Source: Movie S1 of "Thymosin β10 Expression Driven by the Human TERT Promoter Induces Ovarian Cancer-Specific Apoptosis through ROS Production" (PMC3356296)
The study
The authors built a recombinant adenovirus, Ad.TERT.Tβ10, carrying the gene for thymosin β10 (a protein that binds actin monomers) under the human TERT promoter, chosen with the aim of restricting expression to cancer cells. They test what it does in ovarian cancer cells and in normal fibroblasts.

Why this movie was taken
It follows live, subconfluent primary human ovarian cancer cells (from patients with grade III endometrioid adenocarcinoma) co-cultured with fibroblasts, in the presence of Ad.TERT.Tβ10 at 10 MOI. Single grey panel, apparently transmitted light with no fluorescent marker; the paper says a live-cell confocal microscopy system was used. One picture every 30 min; the printed clock reads 05h in the first usable frame and 90hr in the last. Many file frames are repeats. No scale is given. According to the caption, white dotted circles mark features the authors want to point out, and a black dotted circle tracks one fibroblast. No untreated or control-virus culture is shown.

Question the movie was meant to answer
How do the shape, contacts and movement of each of the two cell types change, or not, over time with the virus?

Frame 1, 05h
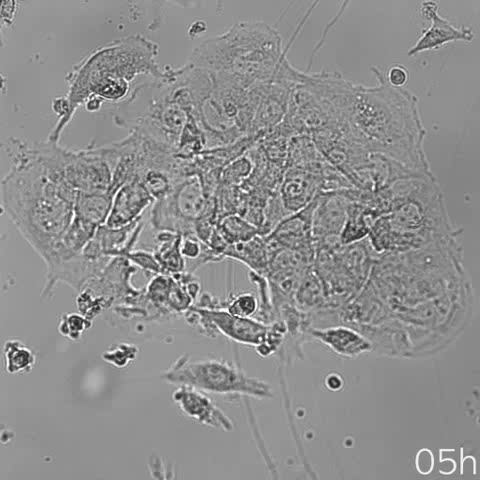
The ovarian carcinoma cells form one cohesive epithelial island. They are spread so thin that nuclei and nucleoli show through, and they press against each other along continuous borders, with broad, flat lamellae at the free edge. Spindle-shaped cells below the island, separate or barely touching it, are probably the fibroblasts; without a marker, I am judging identity by shape alone.

Both cell types depend on actin turnover. Monomers added at filament ends push lamellae forward, while contractile bundles anchored at adhesions and junctions hold cells flat and joined. The smooth, concave rim of the gap in the island suggests that its edge is under tension. Thymosin β10 binds actin monomers, so an excess could starve filament assembly and weaken spreading, contacts and movement. The TERT promoter should be active in telomerase-positive cancer cells. Normal fibroblasts keep their own TERT gene silent, but a promoter delivered on a plasmid was active in normal oral fibroblasts (PMC2394329). The fibroblasts are therefore an imperfect internal comparison, and no substitute for a control virus.

At 5 h the island is still largely intact. If the clock starts at infection, little thymosin β10 has probably accumulated, so this serves as a near-baseline. Some rounded, granular or blebbed cells already lie around and on the island; they may be dying or poorly attached, and cannot readily be blamed on the transgene.

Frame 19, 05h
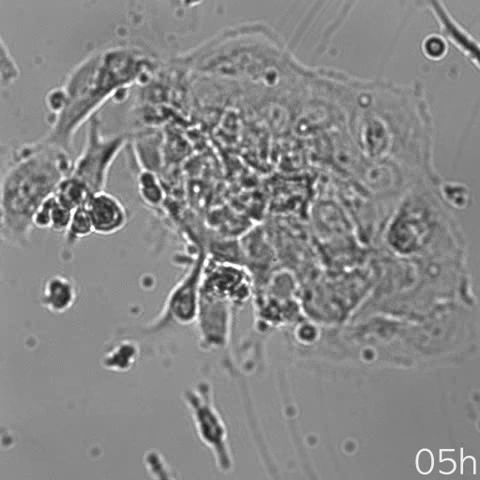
The island is tearing at its weakest place, around the gap seen earlier. Carcinoma cells bridging to the small lobe pull in, round up and bleb into dark clusters, and the gap opens into the surrounding space, leaving the lobe joined mainly by thin strands. This fits the earlier guess of tension: when adhesions or junctions fail, contractile actomyosin pulls the freed cells in. Some may be dying, but shape alone cannot prove it.

The opposite margin keeps its broad lamellae, so retraction is local. The centre looks granular and thicker, perhaps from piled-up cells, though softer focus also blurs borders there. Tailed cells now extend from the torn edge, and presumed fibroblasts below and beside the island shift and change shape, so movement persists.

The tear takes only four picture steps, about 2 h at 30 min each, all under one label; that is fast for retraction along a whole edge. Thymosin β10 could contribute, but so early in the recording, pre-existing damage at the gap could too.

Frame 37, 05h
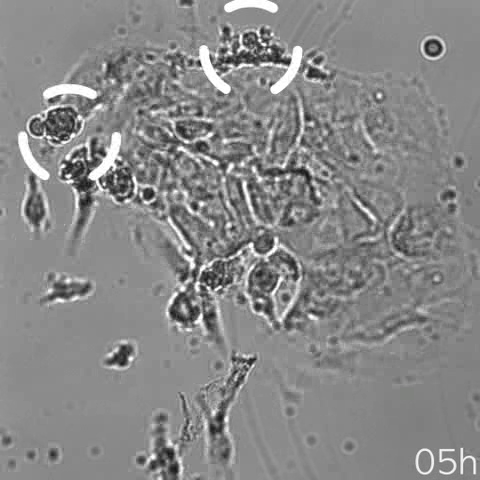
The island is now losing whole marginal cells, and no longer only at the gap. On the far margin, at the first site the authors circle, a carcinoma cell that had kept a smooth, broad lamella collapses within a single picture step (30 min or less) into a row of dark blebs that stay heaped on the edge. A smooth border persists just beneath, so its neighbours hold.

Beside the gap, the flat cells of the small lobe contract into balls. One becomes smooth and round on a thin retraction fibre, then blebs and turns granular instead of respreading as two daughters, which argues against mitotic rounding.

Blebs form where myosin-driven pressure pushes membrane off a weakened cortex, so these cells can still contract while losing adhesion. In other cells, caspase cleavage of ROCK1 drives such contraction and blebbing during apoptosis (PMC8087448), the probable fate here. Actin-monomer sequestration could weaken the cortex, but is not shown.

Presumed fibroblasts keep moving, one toward the torn edge. Those below the island lengthen again after a brief rounding and now haul loose, frayed strands and granular debris.

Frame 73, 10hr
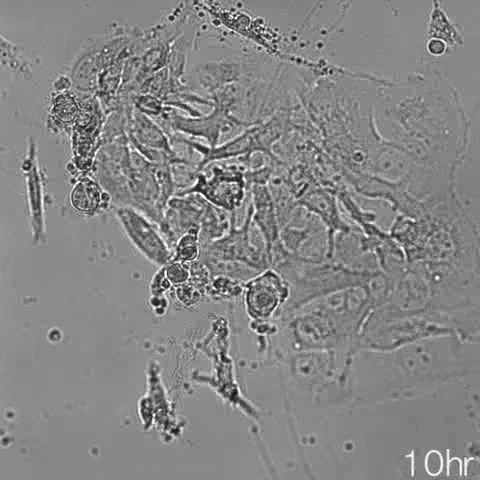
The carcinoma sheet is now loosening from within. Cells that met along continuous borders draw into spindle and star shapes with concave sides, joined by narrow tethers. One central cell has contracted into a dark, ruffled body held by pointed arms. Sharper focus exaggerates the contrast, but the changed outlines are real. Shrinking spread area with junctions holding only at points suggests contractility is outlasting adhesion; actin-monomer sequestration could tip that balance, though a general stress response or partial mesenchymal-like change could too.

The loss is uneven. Beside the old gap, blebbed cells stay rounded and granular rather than respreading, which strengthens the case for death, yet flat neighbours narrow the space next to them. Away from the gap, a broad lamella now reaches past the island's former lower border, so some carcinoma cells can still spread.

The presumed fibroblasts beside and below the island keep reshaping their processes without collapsing; one lengthens into a slender spindle. The two below stay motile while the frayed strands stretch and shift between them, so those strands are loose material stuck to living cells.

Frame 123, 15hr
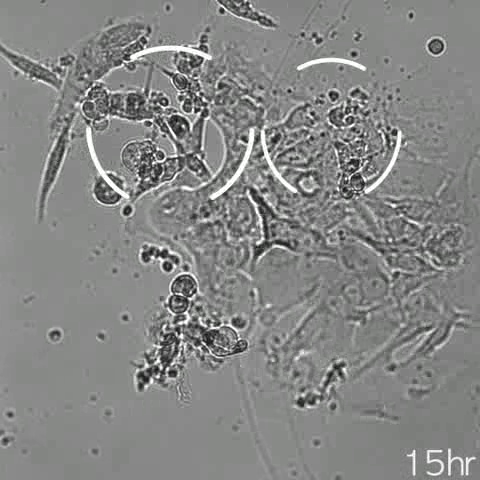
The carcinoma island is now failing in whole patches. After hours of reshaping, the flat flank beside the old gap and a flat patch across the sheet, the two sites the authors now circle, collapse within about an hour into blebbed, granular clumps. Around the flank, a narrow slit between cells widens into smooth-rimmed holes crossed by taut strands. Because cells gather into clumps still joined together, grip on the substrate probably fails before cell–cell junctions, and contraction then drags neighbours together. The blebs and scattered fragments favour apoptosis, though without a control virus the trigger stays open.

Cells between the two sites remain flat, and one lobe spreads a smooth lamella beside the collapsed cells, so actin assembly is not abolished everywhere.

The slender spindle beside the island keeps its shape as another extends in next to it. The presumed fibroblasts below the island repeatedly shorten and stretch out again while towing the frayed strands and dark granules. They end drawn up against the blebbed clump under the island, where their outlines cannot be told from debris, so their last dark, broken look does not show that they died.

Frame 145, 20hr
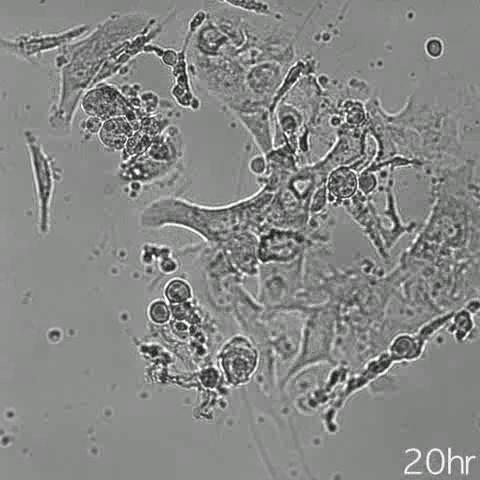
The carcinoma sheet has now separated at the old gap. The bridging cells draw into compact bodies on thin threads, then the last threads are lost and the blebbed flank gathers into a detached clump. Here cell–cell links finally yield too, extending my earlier view that substrate grip fails first. The island edge left behind becomes a smooth concave bay, with a narrow tongue below it, as expected of a contractile rim pulling between its remaining anchors.

The second circled patch stays blebbed, and new holes crossed by strands open beside it. At the opposite lower margin, elongated cells collapse comparatively fast into a beaded row. Their identity is unclear, but the blebbing favours apoptosis. Flat cells with visible nuclei persist between these sites, so death or detachment is still patchy. Variable transduction or transgene level could explain this, but so could local stress.

Beside the island, one presumed fibroblast pulls free, briefly extends branches, then returns to an intact, shorter spindle, so it can still remodel its actin.

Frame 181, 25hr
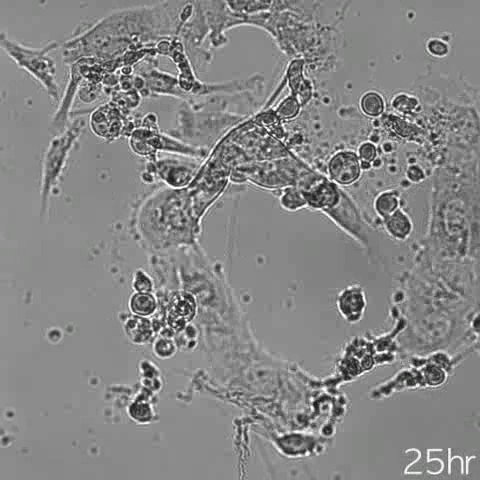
The carcinoma island now tears through its middle. The central cells first shorten into a thick, tightly packed group with sharp borders, still joined. They then draw out into a taut arched band, while the flat cells below thin to narrow processes and withdraw. The opening spreads slowly at first, then rapidly late in the interval, leaving smooth concave rims and new blebbed clumps at the lower margin. Contractility probably pulls faster than weakened adhesions can hold; actin sequestration is one possible cause, but death of load-bearing neighbours would have the same effect.

Motility survives, however. The narrow tongue becomes a broad, rounded lamella, and elongated cells extend from beside the detached clump until they meet the band, so separation at the old gap was not final.

The presumed fibroblast beside the island broadens but stays intact. A dark spindle-shaped cell also leaves the lower debris and crawls beneath the sheet, drawing the frayed strands along, so living, motile cells were hidden in that debris.

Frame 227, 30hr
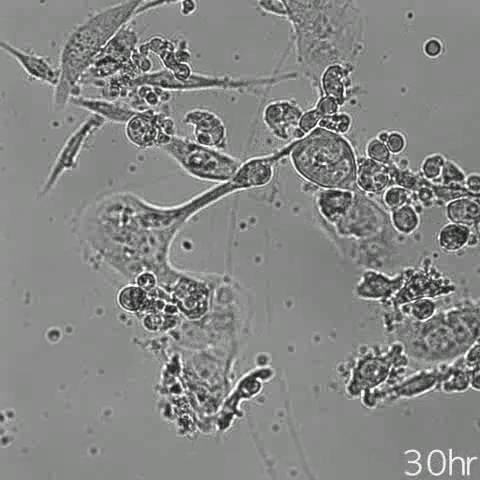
The carcinoma island is now breaking into separate clumps and single cells. The taut band shortens steadily into a compact, smooth-edged body, joined to the former tongue by one thin, stretched cell. It keeps a sharp outline without blebbing, so this looks like contraction after anchors were lost rather than immediate death.

The broad flat sheet across the gap behaves differently. One end of it turns granular and blebbed within the first hour, and about 2 h into this 5 h interval most of the rest collapses within a single picture step into granular heaps, leaving one flat cell with a visible nucleus. Soon afterwards the lower sheet loses its link to that side and narrows, its margins becoming beaded. Losing neighbours probably shifts load onto the remaining adhesions, though apoptosis could spread independently; actin sequestration remains unproven.

Survivors still remodel: one cell spreads a lamella beneath the compact body, and another becomes a flattened spindle touching the tether. Presumed fibroblasts beside the island stay elongated and intact, a contrast that fits selective transgene action but cannot establish it without a control virus.

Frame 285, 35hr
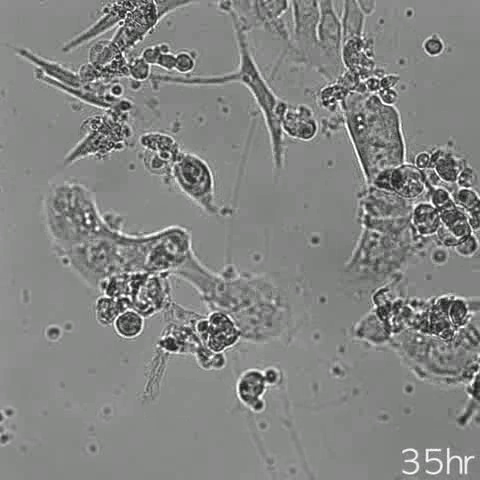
The carcinoma island loses its last bridge across the tear, and the survivors reorganise on each side. The stretched tether cell slips steadily into the former tongue and flattens among its neighbours, its nucleus still visible; the thread it leaves thins for most of the interval, then disappears. As that pull weakens, the compact body elongates toward its remaining contacts, supporting my view that it was alive and under tension.

Lower in the tongue, the beaded margin pulls in and quickly becomes a blebbed clump, probably apoptosis, while the flat cell beside it spreads a lamella away. The wavy strands hanging from the clump look like the loose bundle that spindle cells hauled earlier, so they are not good evidence of retraction fibres. Sequestered actin monomers, if present, are not stopping assembly in every cell. Across the tear, a granular remnant swells a thin, clear balloon, the first such blister; it suggests water entry through a failing membrane, probably secondary necrosis.

A long spindle cell crawls from beside the island to the compact body, then branches and turns into a three-armed shape. A shorter spindle draws back late beneath granular, spiky debris, its tail still smooth, and a broad flat cell nearby narrows and turns granular. If these are fibroblasts, the contrast is less clean, though overlying debris could mimic collapse.

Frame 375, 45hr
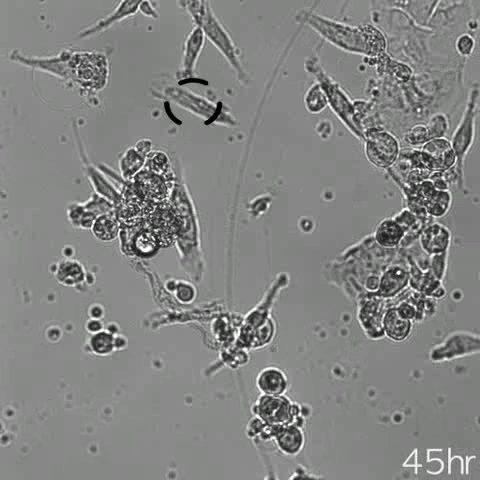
The last broad carcinoma patches are now collapsing. The former tongue first divides: its connecting neck narrows and parts, the cells on one side draw into a flat wedge, and the released cell spreads as a disc. Both stay flat for hours, then collapse in the same picture step (30 min or less), although they no longer touch, leaving blebbed heaps beside the loose strands. Across the tear, the broad column cell and the flat cell below it collapse earlier, and a clear balloon bulges from the new clump. Slow loss of spread area followed by sudden failure fits contraction against weakening anchors, then probable apoptosis; the near-simultaneous end suggests a shared cue or similar dose, and actin sequestration remains one candidate. A lamella beside the right-hand clump shows that spreading persists.

The authors' circle identifies one spindle as a fibroblast. It leaves the debris cluster and crawls into open space, keeping its elongated shape without blebbing. The short spindle that lay under granular debris at 35 h soon stretches out again, so debris had disguised it. Other spindles also travel, and some end against the new heap. Without a control virus, selectivity stays unproven.

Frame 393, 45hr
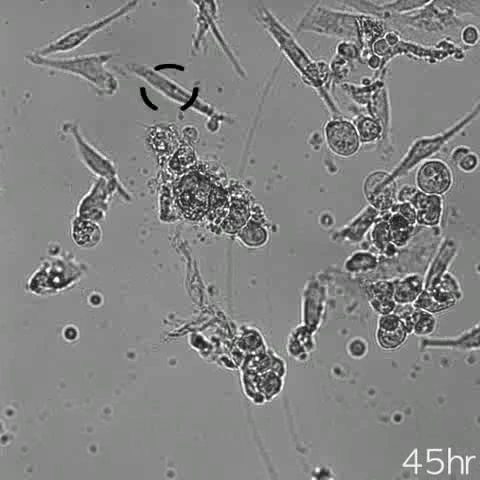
The remaining carcinoma cells now mostly change as corpses and loose aggregates. A translucent flat area near the upper margin stays spread at first, then shrinks quickly into strands and a beaded row, while a smaller flat cell persists among the right-hand clumps. The central heap briefly rounds up with smooth borders, then comes apart into granular bodies, some with pale, ballooned spheres. This fits apoptotic cells, uncleared by phagocytes, losing membrane integrity (secondary necrosis), though no dye confirms it. Loose, wavy strands still run between the heaps, and the lower chain packs against its neighbour, so cell–cell stickiness outlasts spreading.

The presumed fibroblasts keep crawling. One slides out from under a granular body, which is left as a free ball while the spindle stays smooth; this again shows that overlying debris made some look granular. The circled fibroblast travels out and back, always bipolar. Their actin machinery clearly still works, but without a control virus this contrast may reflect cell-type resilience rather than promoter selectivity.

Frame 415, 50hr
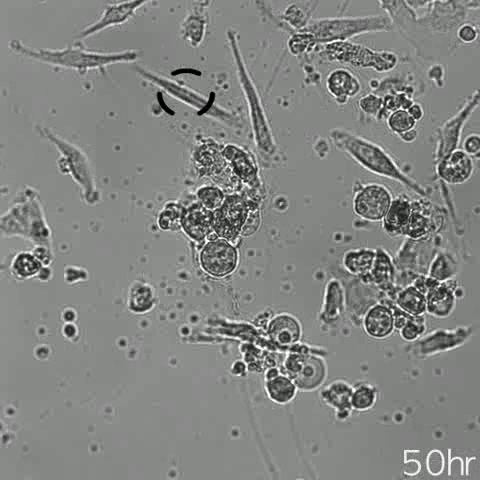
The carcinoma remnants are now swelling and loosening, which fits late-stage death. The compact lower clump opens into separate rounded bodies that still touch, two of them enclosed in wide, clear blisters, and a smooth sphere enlarges beneath the central heap. Such ballooning suggests water entry through failing membranes, probably secondary necrosis, though no dye tests this. The loose strands between the heaps are drawn down into the lower clump, so the two heaps now lie apart. Thin flat material persists among the right-hand clumps and may be a surviving spread cell.

The circled fibroblast crawls down to the central heap and backs away, staying bipolar. A second spindle comes down from above, briefly overlaps it, then separates and lies alongside, both intact. Others also travel and reorient, which requires cycles of actin assembly, adhesion and release. This deepens the contrast between the cell types, but whether it reflects promoter selectivity remains open without a control virus.

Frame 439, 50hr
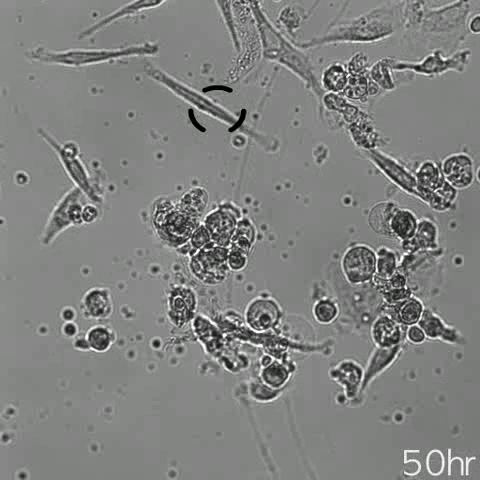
The carcinoma remnants are now passive material that living spindle cells push, pull and carry. Spindles enter the central heap, extend processes from it and leave again, while its bodies shift and regroup without respreading. The right-hand clumps regroup into a beaded chain, so remnants still cling together.

Membrane failure seems to continue. One blister in the lower clump fades to a faint outline, as if its contents leaked out, while another balloons late beside a dark body on the right. Both fit secondary necrosis, still without a dye. The thin flat material there is stretched and partly covered by shifting remnants but is still present at the end; it could be a very flat cell or a residue left on the substrate.

The circled fibroblast advances until its lower end meets the heap, briefly overlaps a spindle emerging from it, and then holds its place while heap and spindle draw away, still bipolar. On the left, a broad granular cell narrows into a smooth spindle carrying rounded bodies, supporting the view that debris can disguise living cells. Selectivity remains untested.

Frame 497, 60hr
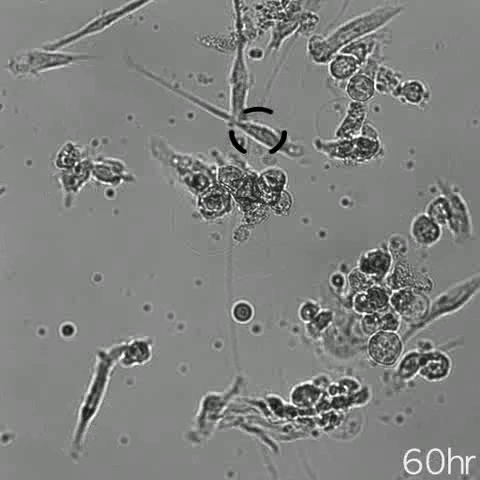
The presumed fibroblasts remain the motile population, and carcinoma remnants move mainly with them. The circled fibroblast stays nearly in place and lengthens for most of the interval, then its body slides forward late, leaving a long thin tail while a second spindle meets it. Such delayed tail release probably reflects rear adhesions yielding more slowly than actin-driven advance. At lower left, another spindle ends up elongated beside a rounded remnant, apparently attached to it.

The lower clump shifts, with spindles and loose strands extending from it, and takes up a previously separate irregular body; the remnants show no respreading. Probably their surfaces are still sticky and living cells tug on them.

The thin flat material by the right-hand clumps persists, with a nucleus-like centre and a changing edge: a very flat cell now seems likelier than residue.

On the left, cells compact, re-extend, then compact again into granular bodies, so compaction alone does not prove death. Without a control virus, selectivity remains untested.

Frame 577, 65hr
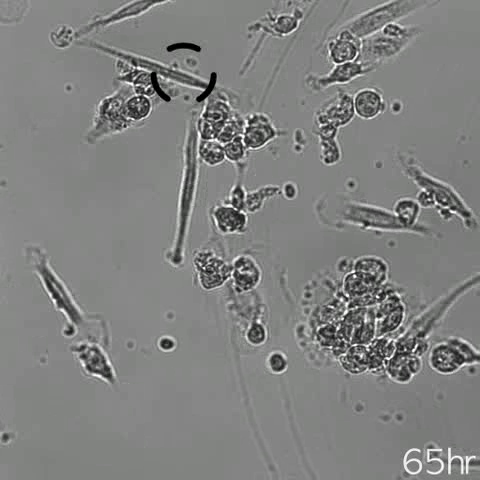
The living spindle cells now break up and redistribute the carcinoma remnants. The central heap first packs into a compact ball, then is drawn into a chain as spindles extend through it. One carries a clump outward at its leading end; later a smooth, straight spindle lies beside the divided heap, with small clumps scattered beyond. Sticky remnants are probably towed by actin-driven crawling and dropped when attachments fail, so aggregate movement is no sign of carcinoma motility.

To the right, the lower clump and its frayed strands are gathered into the neighbouring aggregate. The flat cell there keeps a nucleus-like centre at first, then looks speckled as remnants settle over it, until only a fringe with droplets is exposed. Burial under the heap explains this as well as collapse would.

The circled fibroblast stays bipolar and shuttles along its own axis. After an early slide back from the heap it moves roughly half its length farther away, then returns and straightens. Adhesion, release and actin assembly therefore still cycle, but selectivity remains untested.

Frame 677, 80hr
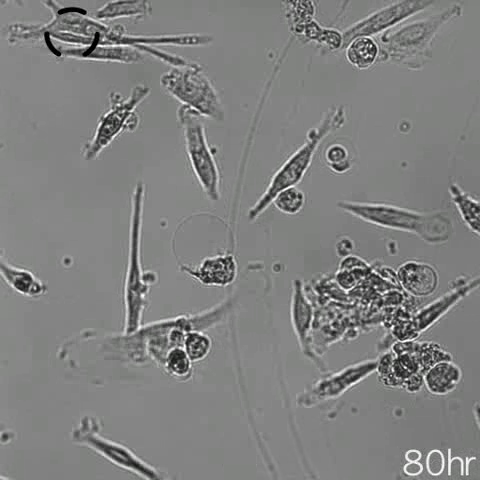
The carcinoma remnants have lost their central heap: spindle cells crawl through it, and its bodies pack, split and are carried off in separate clumps. One dark remnant trails a huge, very thin, clear balloon that keeps its outline as the remnant moves, while another sphere lies swollen by the right-hand aggregate. This fits membrane failure in secondary necrosis, though no dye tests it.

Living cells are meanwhile unmasked. At lower left, a clump gives way late to a broad, pale lamella still bearing rounded bodies; at upper right, a flat cell cleared of debris shows its nucleus. Beside the right-hand aggregate the translucent sheet lies exposed again for hours as a flat, sharp-edged area, so burial rather than collapse hid it before; only late does it look granular. Whether these flat cells are fibroblasts or surviving carcinoma cells is unclear.

The circled fibroblast lingers among remnants and other spindles. The authors' mark then jumps about half a cell length in one picture to a shorter cell bearing debris, which lies among elongated spindles thereafter; continuity of identity there rests on their tracking. Marked and neighbouring spindles stay extended and motile, but selectivity remains untested.

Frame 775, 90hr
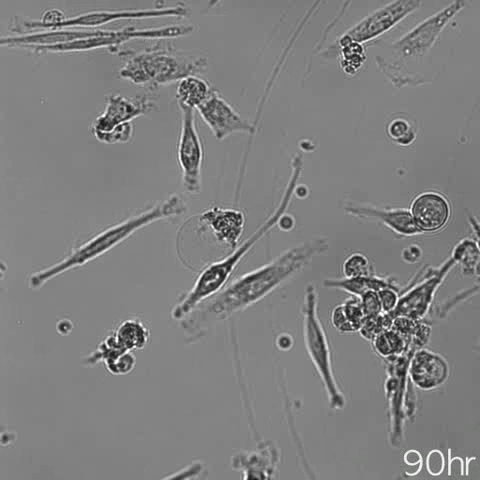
The culture ends as a sparse population of motile spindle cells among inert carcinoma remnants. The broad, pale cell unmasked at 80 h narrows into a long band, crawls up and away, and leaves its rounded bodies behind, ending smooth and elongated. This suggests it was a debris-laden fibroblast rather than surviving carcinoma, though no marker settles it.

The two right-hand clumps merge, then are drawn out among spindles; the granular sheet beside them shrinks away, and no remnant respreads. Near the end, a spindle touches a smooth, swollen sphere near the aggregate, and the two move off together, a clear case of a living cell towing a remnant. The ballooned corpse keeps its clear blister while its dark body swings around it, as expected of a passive remnant.

The circled fibroblast stays bipolar, lying parallel to neighbours as fibroblasts often do, until the mark shifts late; the last picture carries no circle. A few flat cells look rough and granular, so late stress is possible. The contrast fits tumour-restricted thymosin β10 depleting polymerisable actin, but viral toxicity, differing infection or fibroblast resilience could produce it; an untreated or control-virus culture is needed.

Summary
Carcinoma cells need actin assembly to spread, and adhesions and junctions to resist their own contractility. At 05h, thin cells form a mostly intact island under tension around a gap, with some blebbed cells already present. Within the next 4 h, all inside the 05h label (the clock advances in 5 h steps of about ten pictures), the gap tears and marginal cells collapse. By 10–15hr the sheet loosens internally and whole patches bleb into clumps. Between 20 and 35hr contraction outlasts anchorage: the island splits, bridges stretch and fail, and some survivors still spread lamellae. By 45hr the last broad patches collapse, often abruptly, probably by apoptosis. Clear blisters on remnants appear from 30hr and become common from 45–50hr, suggesting secondary necrosis, and spindle cells move the remnants about, though a few flat cells of uncertain identity remain. Spindles crawl, tow debris and stay elongated to 90hr. Thymosin β10 sequestering actin monomers could weaken spreading and adhesion, but neither its expression nor filamentous actin is visible here.

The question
The movie answers the descriptive question clearly for the carcinoma island and partly for the fibroblasts. Carcinoma cells lose spread area, then contacts and their own motility: joined and flat at 05h, blebbed in the circled patches at 15hr, split into fragments at 35hr, and mostly rounded remnants at 50hr. The circled fibroblast emerges from debris at about 40hr and stays bipolar and motile, although the mark jumps at about 70hr, so later identity rests on the authors' tracking. Other intact spindles persist at 90hr; earlier spindles that looked dark or granular were carrying or lying under debris, and at least some later stretched out again. Identity rests on shape, apart from the circle. The movie does not answer whether the virus, thymosin β10 or TERT selectivity causes the difference, because no untreated or control-virus culture is shown. A delivered TERT promoter can also be active in normal fibroblasts (PMC2394329), so survival need not mean absence of expression.

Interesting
1. Carcinoma cells fail in patches and abruptly, sometimes after hours of slow retraction and sometimes straight from a smooth lamella; near 45hr two separated patches collapse within the same half hour. Load may pass to neighbours as anchors break, or death signals may spread locally; variable infection could also explain it. I am confident of the pattern, not the cause. Test with a caspase reporter, traction-force imaging, a tagged transgene and myosin inhibition.

2. Spindle cells tow and drop carcinoma remnants and loose strands, which persist for days. Sticky corpses may be escaping engulfment, and shedding them reveals living cells that looked dead. I am fairly confident of the towing, less so of failed clearance. Test with differently labelled cell types, a viability dye and a pH-sensitive engulfment dye.

3. Spindle cells dominate at 90hr, and a few flat cells look rough. Most are probably fibroblasts, but some could be carcinoma survivors with a mesenchymal-like shape, and the rough cells could be late virus damage. My confidence is low. Test by lineage-labelling before mixing, then staining for epithelial markers and thymosin β10, beside control virus.

